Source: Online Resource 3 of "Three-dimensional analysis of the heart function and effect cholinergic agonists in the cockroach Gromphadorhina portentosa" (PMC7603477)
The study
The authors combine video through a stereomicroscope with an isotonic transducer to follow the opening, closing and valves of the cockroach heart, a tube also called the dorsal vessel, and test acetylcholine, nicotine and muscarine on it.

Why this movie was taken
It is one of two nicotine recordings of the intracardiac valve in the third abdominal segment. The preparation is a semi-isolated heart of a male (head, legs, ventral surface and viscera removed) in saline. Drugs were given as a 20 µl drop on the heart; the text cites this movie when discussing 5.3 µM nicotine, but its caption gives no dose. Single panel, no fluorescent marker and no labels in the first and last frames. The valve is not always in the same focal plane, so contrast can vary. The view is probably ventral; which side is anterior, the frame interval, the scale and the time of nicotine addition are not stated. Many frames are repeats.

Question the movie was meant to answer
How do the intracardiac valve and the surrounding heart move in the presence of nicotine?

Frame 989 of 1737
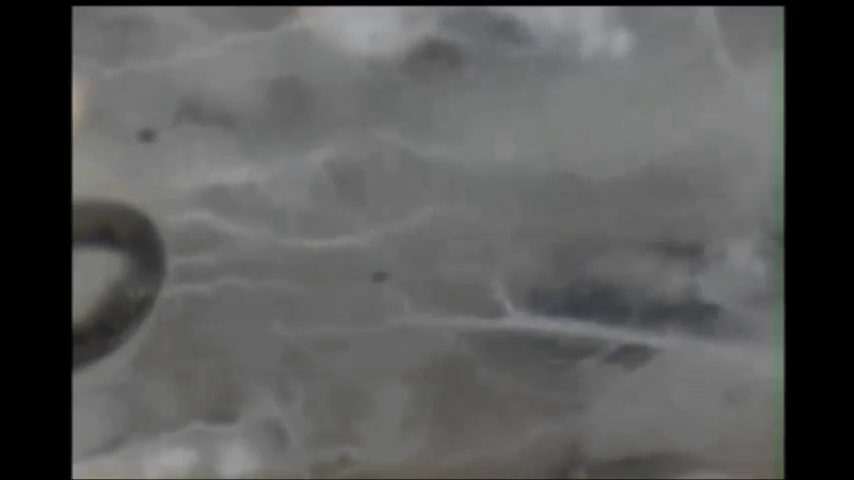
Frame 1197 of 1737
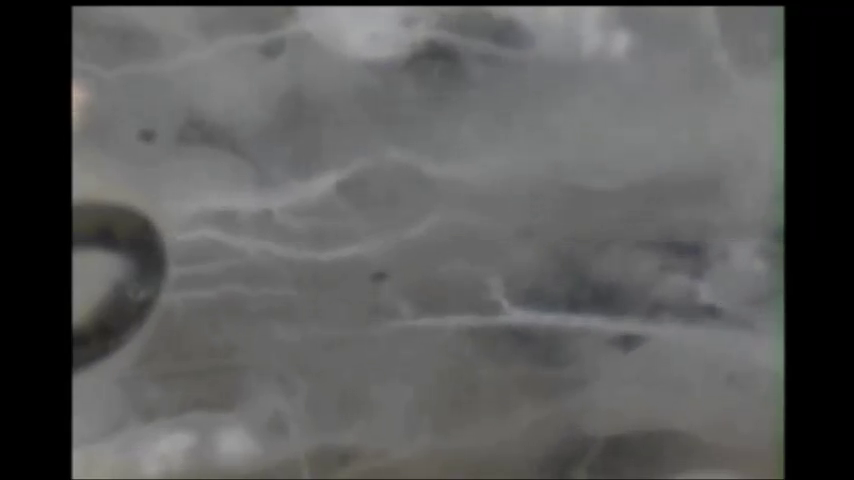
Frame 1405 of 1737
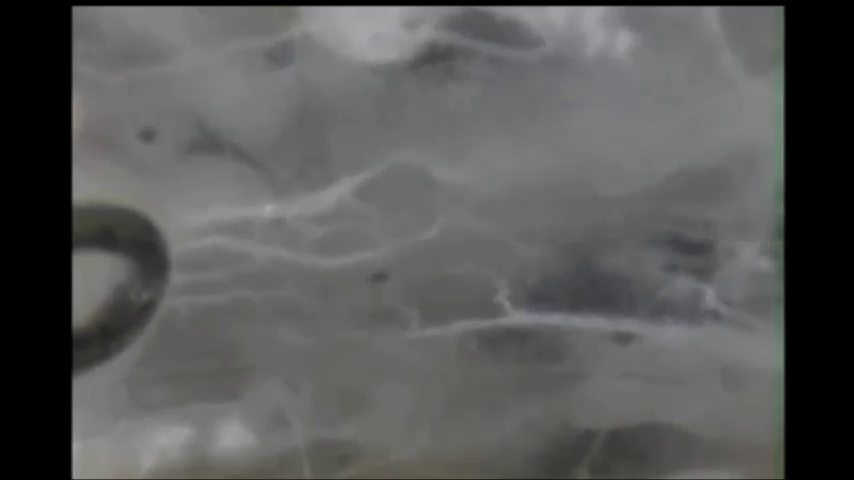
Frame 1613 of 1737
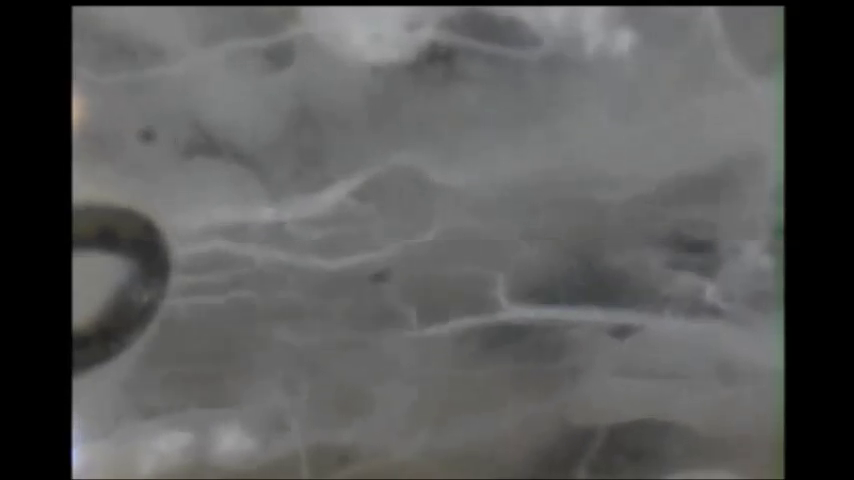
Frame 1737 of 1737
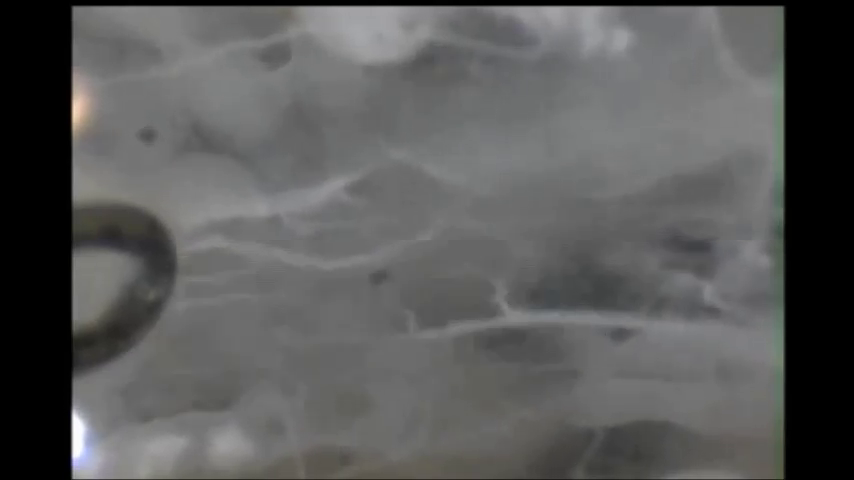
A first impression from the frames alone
Flanking tissue stops cycling and stays near one phase of the control beat, and does not recover with closure. Seen in the sampled frames: in the control the crescent and the valve-end flank patch come and go together. They are visible at 301 and 509 and absent at 233, 468 and 569, when strands are splayed and patches by the pale lobes appear instead. They still come and go after the veil (781 versus 797 and 844). From about 938-1032 onward the crescent and flank patch are present in nearly every sampled frame, while the splayed posture with dark patches by the pale lobes is no longer seen. This persists to 1737, although full closure has returned by then. Inference: the mean position of the vessel's suspension (alary muscles, septum, connective strands) may have shifted, a slower effect separate from the beat. Focus change, clearing saline or relaxation after the drop could also do this, but patches on both flanks settling into the same control phase makes general contrast change less likely.

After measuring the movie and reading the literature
Nicotine leaves the cockroach heart half-shut, still beating
In one recording, after a nicotine drop the cockroach heart opens less and less with each beat and hovers near its squeezed position, so the tissue beside it seems to stay in one phase; the authors already report this loss of opening.

The cause is untested: there is one preparation and no saline-drop control. What follows is what can be seen.

The cockroach heart is a muscular tube hung in connective tissue. In the control, vessel and flanks move as one: when the tube is narrow, the crescent and valve-end flank patch are dark; when it is wide the strands splay and dark gaps open by the pale lobes. Patch brightness follows vessel width with r of 0.98, 0.98 and -0.95. The reader described the control correctly.

After the drop, the first four tracked beats are as wide as in control, 202 against 200 px. The wide extreme then falls to 175, 157, 137 and 130 px, while the narrow extreme changes far less, from 128 to 111. After frame 1000, 32 of 33 beats never pass the control mid-width, and every kept frame resembles the narrow phase more than the wide one. The posture shift is real and gradual. The no-drug movie shows no such loss of opening.

'Stops' is too strong. After 1000 the crescent keeps at least a tenth of its control range in 31 of 33 beats, the flank patch in 28 and the lobe patch in 33, but the crescent never keeps half. From 1300 to 1600 the first two nearly vanish, so the reader's impression is understandable. What is left still follows vessel width. 'Does not recover' is partly right: narrowing peaks at about 1555 and partly reverses, but the last complete beat reaches only 151 px and valve toggling only 57-71% of control.

The simplest account is loss of diastolic opening, with the flanks carried along. A suspension shift independent of the beat is not needed, although weaker alary pull could be why the tube fails to open. Lighting and focus changed across the cut, so patch darkness is unreliable; strand positions show the effect. The dark-rimmed body is probably the transducer sensor; it shifted 30 px, so mechanical load remains a rival.

The paper already reports about 20% less opening at 5.3 µM and plots a trace sliding in the systolic direction with shrinking beats, and mentions alary muscles and connective tissue. Against my reading: Online Resource 4 shows no progressive slide, Fig. 5c shows higher amplitude, and the beat here speeds up from 26 to about 20 frames whereas 5.3 µM hearts slow. What is left as new is small: an abrupt valve arrest during gradual narrowing, seen once.

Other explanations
1. Separate slow change of the suspension (alary muscles, septum), the reader's reading. For: strands outside the wall move; authors say alary muscles and connective tissue are affected; weaker alary pull would leave the vessel narrow. Against 'separate from the beat': patches follow width beat by beat and the loss is graded. As an independent process about 0.1; as a contributor to lost opening not excluded.
2. Focus or clearing saline. For: sharpness and brightness change after the drop. Against: both edges shift gradually and in opposite directions, the fat body stays within about 1 px vertically, sharpness is nearly flat from 1200 (0.0053 to 0.0051) while width changes. About 0.05 for posture; probably contributes to patch darkness.
3. Mechanical load. The dark-rimmed body resembles the object arrowed as transducer sensor in both frame figures (inference here). It shifted 30 px at the cut and crept about 6 px more. Against: most of the shift precedes the narrowing, and full-width beats follow it. About 0.15; needs a saline drop.
4. Run-down with time: no-drug movie shows none, but it is another preparation. About 0.05.
5. Sparse stills catching one phase: excluded as sole cause (33 of 33 beats measured), but it explains 'stops'.

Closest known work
Nearest, opened: PMC7603477 (source). Same preparation and drug; reports reduced opening and plots baseline decline with smaller beats; does not describe the flanks or the order of valve and wall changes, which is all that is left as new. PMC11213956 (passages read): semi-isolated bee heart; a diamide insecticide slows contraction and relaxation and can stop the heart; says alary muscles likely aid diastole and prevent collapse; different drug, target and insect. PMC10822924 (passages read): review noting that severing alary muscles can collapse the heart chamber and that they may set opening rather than rate; no nicotine hits. PMC7903996 (title and opening only, not opened): tobacco smoke and fly heart function.

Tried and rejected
Patch intensity alone: confounded by lighting change across the cut, so backed by ridge tracking and posture correlation. Tracker loses the upper strand under the veil before frame 784; those frames left out. Beat count in 1400-1600 (31 frames per beat) reflects missed tiny beats, not slowing; spectra give about 20 frames for the lobe patch late, but half-period or long-period peaks for the flank patch. My earlier statement that valve toggling stopped before much narrowing was too strong: width had already lost about 20 px. Right lumen box rejected for recovery. Conversion to seconds or Hz rejected because the frame interval is unknown. Literature searches found no closer nicotine study in the open corpus.

